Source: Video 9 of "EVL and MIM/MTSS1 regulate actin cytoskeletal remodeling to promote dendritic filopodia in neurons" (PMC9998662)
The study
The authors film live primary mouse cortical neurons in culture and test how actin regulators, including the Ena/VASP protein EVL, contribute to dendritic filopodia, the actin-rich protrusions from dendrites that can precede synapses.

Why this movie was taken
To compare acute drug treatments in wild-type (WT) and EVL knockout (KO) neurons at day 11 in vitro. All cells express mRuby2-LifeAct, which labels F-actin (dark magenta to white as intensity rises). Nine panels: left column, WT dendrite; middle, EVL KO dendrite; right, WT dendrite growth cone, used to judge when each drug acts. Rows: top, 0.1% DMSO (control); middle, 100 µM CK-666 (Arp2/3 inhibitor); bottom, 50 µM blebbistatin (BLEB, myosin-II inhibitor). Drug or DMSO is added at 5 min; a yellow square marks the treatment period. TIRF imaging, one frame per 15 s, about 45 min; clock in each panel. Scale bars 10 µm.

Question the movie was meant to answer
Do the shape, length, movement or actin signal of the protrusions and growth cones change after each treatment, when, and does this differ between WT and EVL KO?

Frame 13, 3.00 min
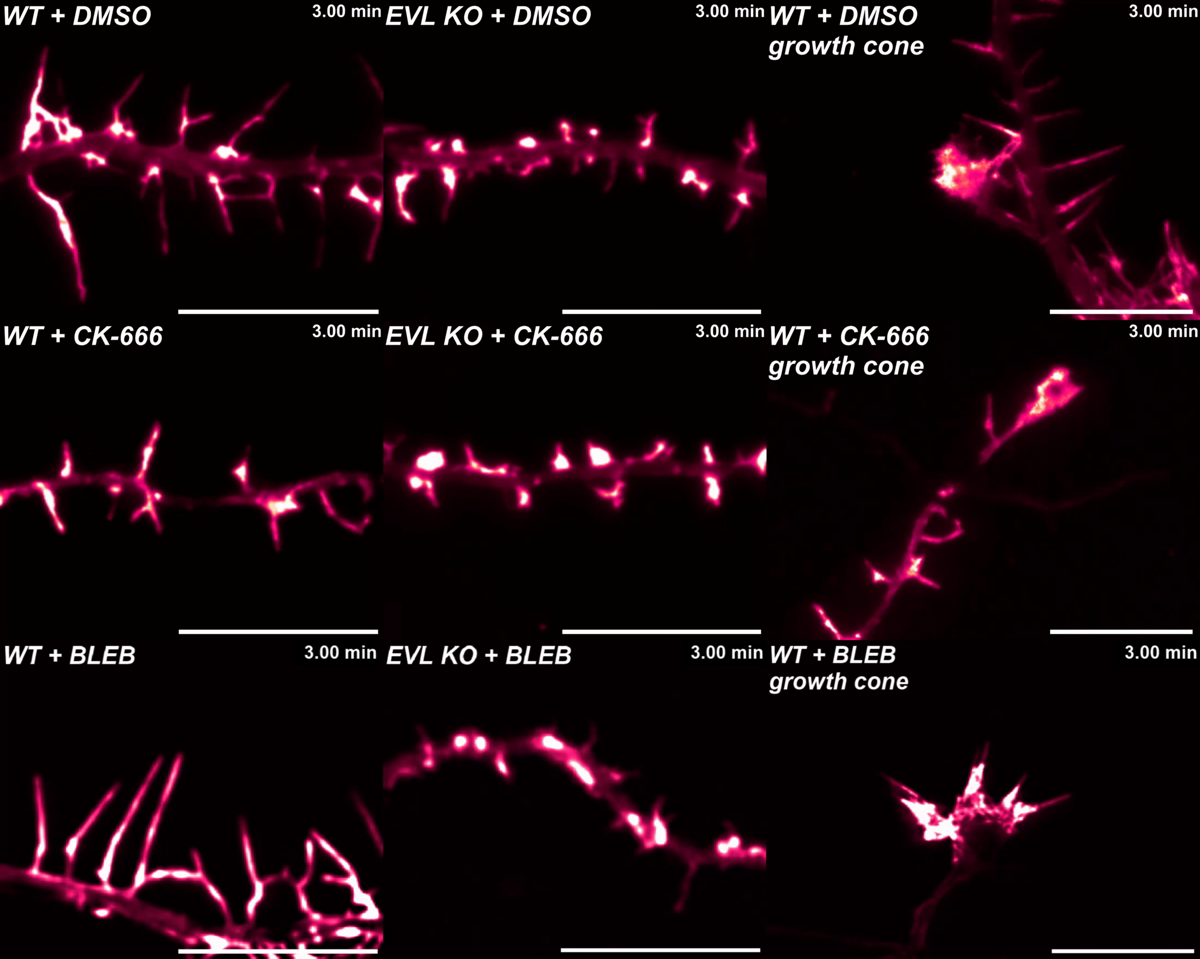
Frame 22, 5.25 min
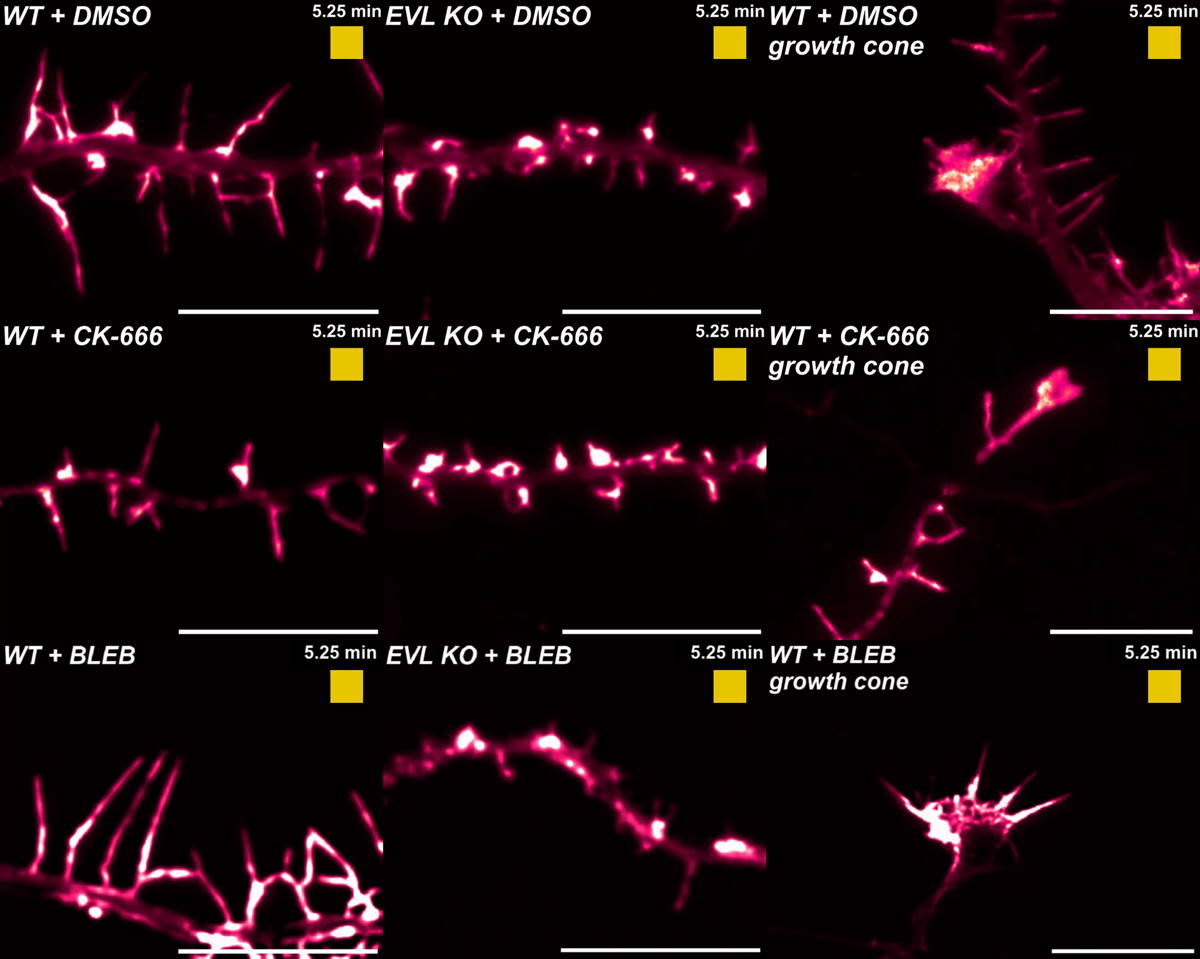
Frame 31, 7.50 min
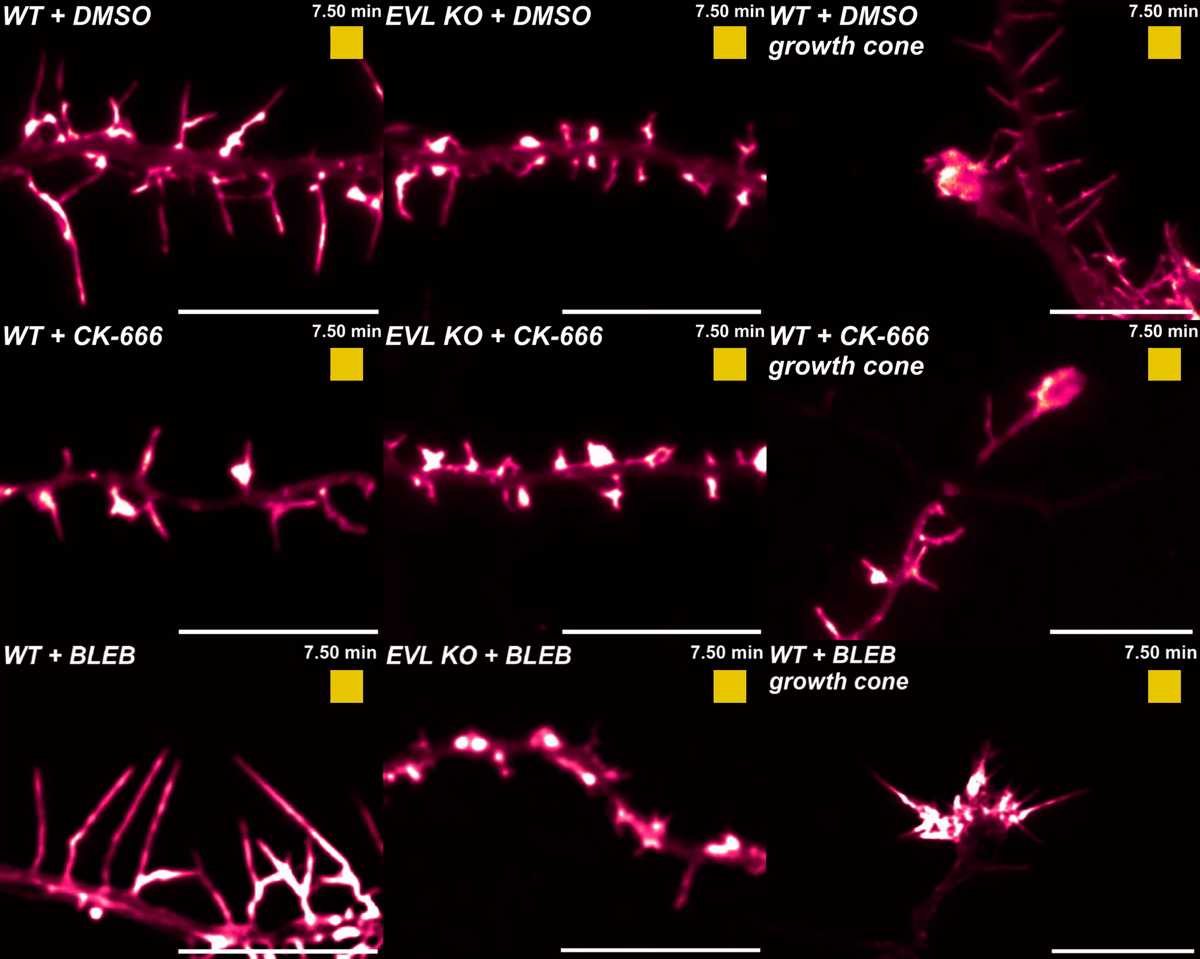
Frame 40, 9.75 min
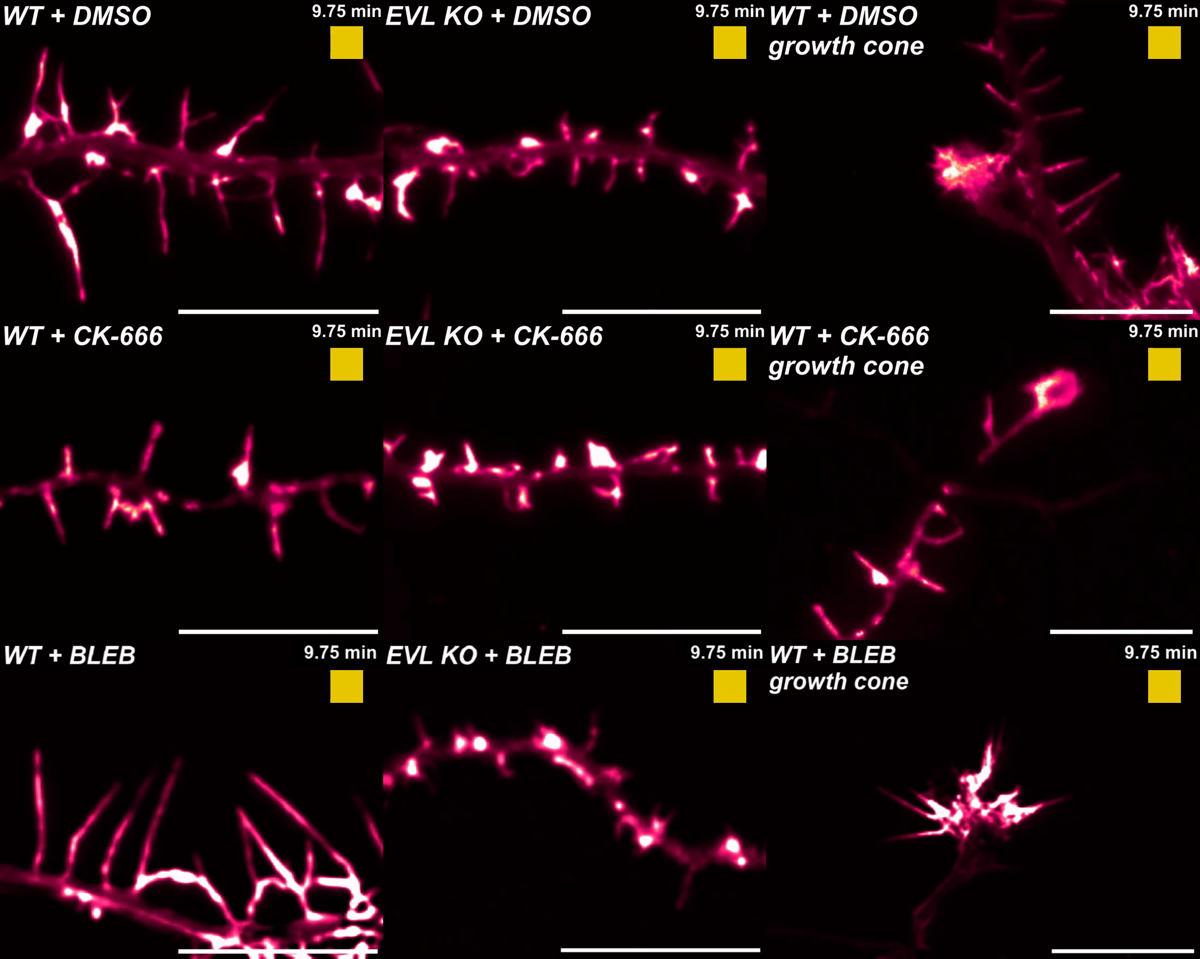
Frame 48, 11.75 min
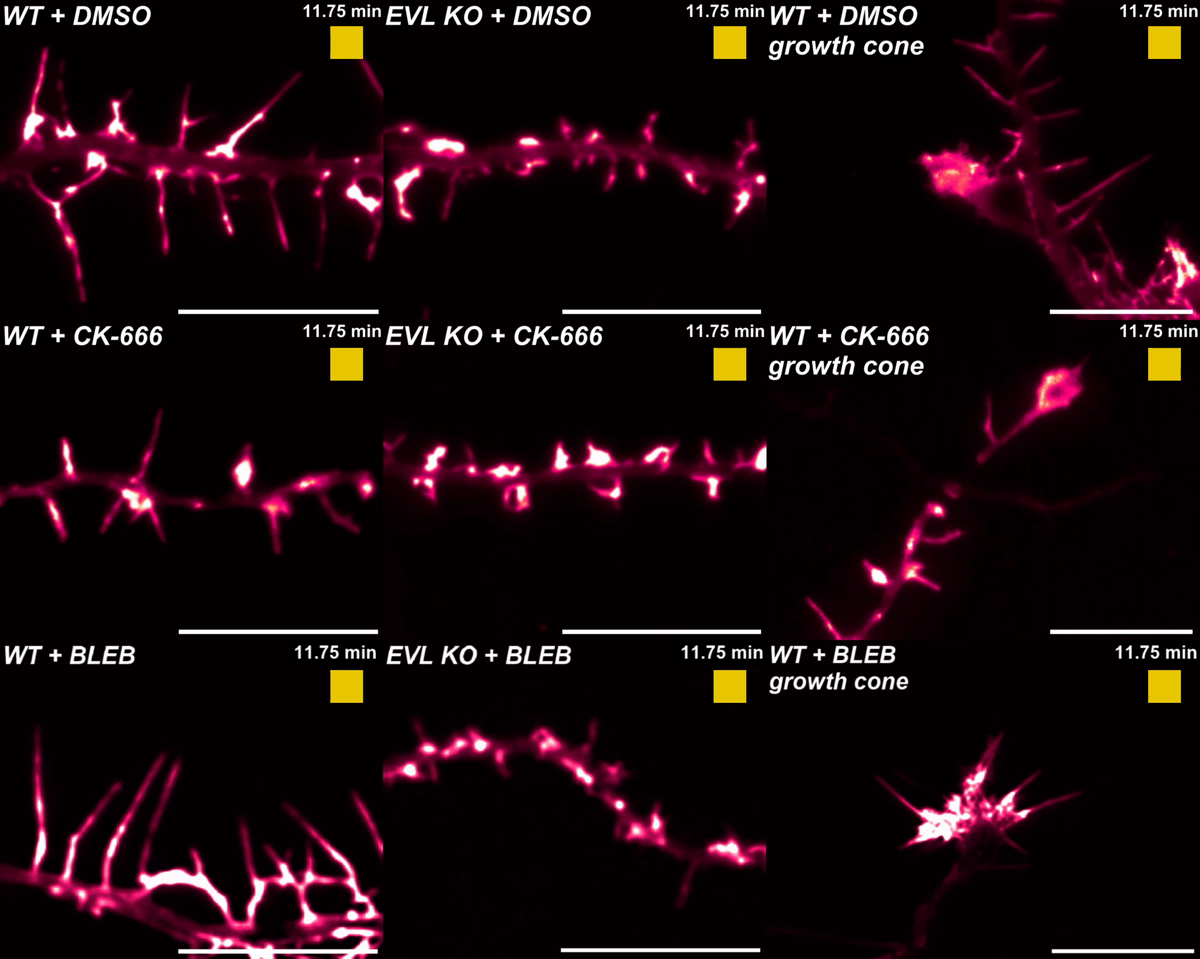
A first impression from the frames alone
A blinking F-actin spot on the shaft marks a site that later makes filopodia repeatedly. Seen: a small F-actin spot comes and goes on this segment from before the drug (about 1.25-3.75 min, again near 6, 10 and 15-16.5 min). Short processes leave about the same place near 17.5-21 min. The filopodium that reaches nearly 5 µm at 31.25 min and another at 38-39 min start there as well. The notes treat these as separate outgrowths. Established: actin patches can precede filopodia on neurites. Inference: a long-lived nucleation site keeps firing for 40 min, and under CK-666 its output shifts from spots to long filopodia. Spot position wanders by about 1 µm, so passing patches are possible.

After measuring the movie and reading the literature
Blinking actin spots lie beside a regrowing filopodium
On one drug-treated mouse dendrite, a small stretch of shaft keeps flashing with actin for 44 minutes, and about half a micrometre away a single filopodium appears at about 14 minutes, shrinks to a stub and regrows, but earlier flashes did not predict where filopodia formed in 17 births counted.

The first reader proposed that one shaft site on a wild-type dendrite blinks with actin, then repeatedly makes filopodia, its output shifting under the Arp2/3 inhibitor CK-666. Two tests matter and neither supports it. Spots did not predict filopodia: in 17 births across five panels, prior spot occupancy was 0.372 against 0.388 in controls. That test has no working positive control and nine births come from one panel. The marker test, for nucleators, Ena/VASP or contacts, cannot be run on this movie, so cause is untested.

What is seen is one site. Brief bright spots recur from the first minute to the last. After the drug they cluster within ±0.25 µm; before it, 12 spots do not cluster, so a pre-drug site is not shown. A filopodium stub appears at 13.5-13.75 min. Later extensions reach 5.2 µm at 31.25 min and 4.1 µm at 39 min, and a stub remains in 24 of 26 quiet frames. I infer one filopodium that shortens and regrows, though one outgrowth at 33-36 min had its base about 0.35 µm nearer the spots.

Spots and base are neighbours. Their medians differ by about 0.5 µm, and before birth the future base was among the quietest shaft (0.06 against 0.44). In nine frames inspected, six show them apart and three coincide. Spots continue beside the filopodium at 1.3-1.7 per minute, against 1.5-1.9 before, so there is no switch. Two other bare stretches of the dendrite fire at 0.93 and 0.78 per µm per minute, and three of three untreated dendrites in Video 3 have clustered shaft spots.

One result favours a link: a 14-frame burst at the hot spot coincides with the stub. But it starts with the stub, not before, and runs of 12 to 44 frames occur at other off-protrusion positions. A further possibility emerged: a process sweeping in from the right reaches this place one frame before the stub appears.

Actin patches preceding dendritic filopodia are known (PMC4381785), and related fly work describes blobs and bursts. The source paper shows MIM and EVL foci before filopodia in Figure 7, and Figure 8A appears to outline this very outgrowth; it does not plot the spots. Figure S7 adds nothing on this. Observation partly confirmed; a single nucleation site remains possible at about one in five, a CK-666 switch is unlikely. Low interest.

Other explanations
1. A 0.5-1 µm actin domain seeds the filopodium. About 21%. For: 14-frame burst with the stub, published patch precedent. Against: offset, quiet base, burst not earlier than birth, equally long runs elsewhere, no prediction.
2. The stub was left or captured by a process sweeping in from the right. About 13%. For: process in frames 53-55 reaching x about 210 just before the stub. Against: 15 s gap hides the handover; the stub then regrows from the shaft. Untested.
3. CK-666 switches one site from spots to filopodia. About 3%. Against: spot rate persists; birth at 14 min precedes the stated ~20 min to maximal inhibition; 1 site, no matched DMSO case.
4. Passing patches. About 2% after the drug: vertical kymograph clusters, position versus time Spearman 0.016, p=0.88. Open for pre-drug spots.
5. Drift, focus or display artefact. Under 1%.

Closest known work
Nearest: PMC4381785 (opened): actin patches preceded 89±6% of exploratory dendritic filopodia in cultured neurons; same principle, but in the passages read no CK-666 time course of one regrowing site. PMC9998662 (source; opened): MIM/EVL foci before filopodia, hot-spot model. PMC6168249 (opened): moving actin blobs stall at future Drosophila branch sites; 24% of stalls (n=49) led to branching; ours are fixed. PMC12516318 (opened): Spire-dependent actin burst immediately before fly dendrite outgrowth; ours starts with, not before, the stub. Left as new: one example of a recurring spot cluster about 0.5 µm beside a filopodium that regrows from a persisting stub.

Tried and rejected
Prediction test: no prior-spot excess, 17 births; longest run around birth 5.24 vs 4.30 frames, p=0.19. First base finder locked onto the neighbouring protrusion at x=229, replaced in a check. The simultaneous offset median there (7 px, n=66; 10-90% 0-20.5 px) may include residual nubs or the spots themselves and is not relied on. First draft's burst frames (53-66) corrected to 55-68. First draft's '89% favours a link' argument and three 'other' bare stretches narrowed: only two are other. V4 not usable at its sampling.

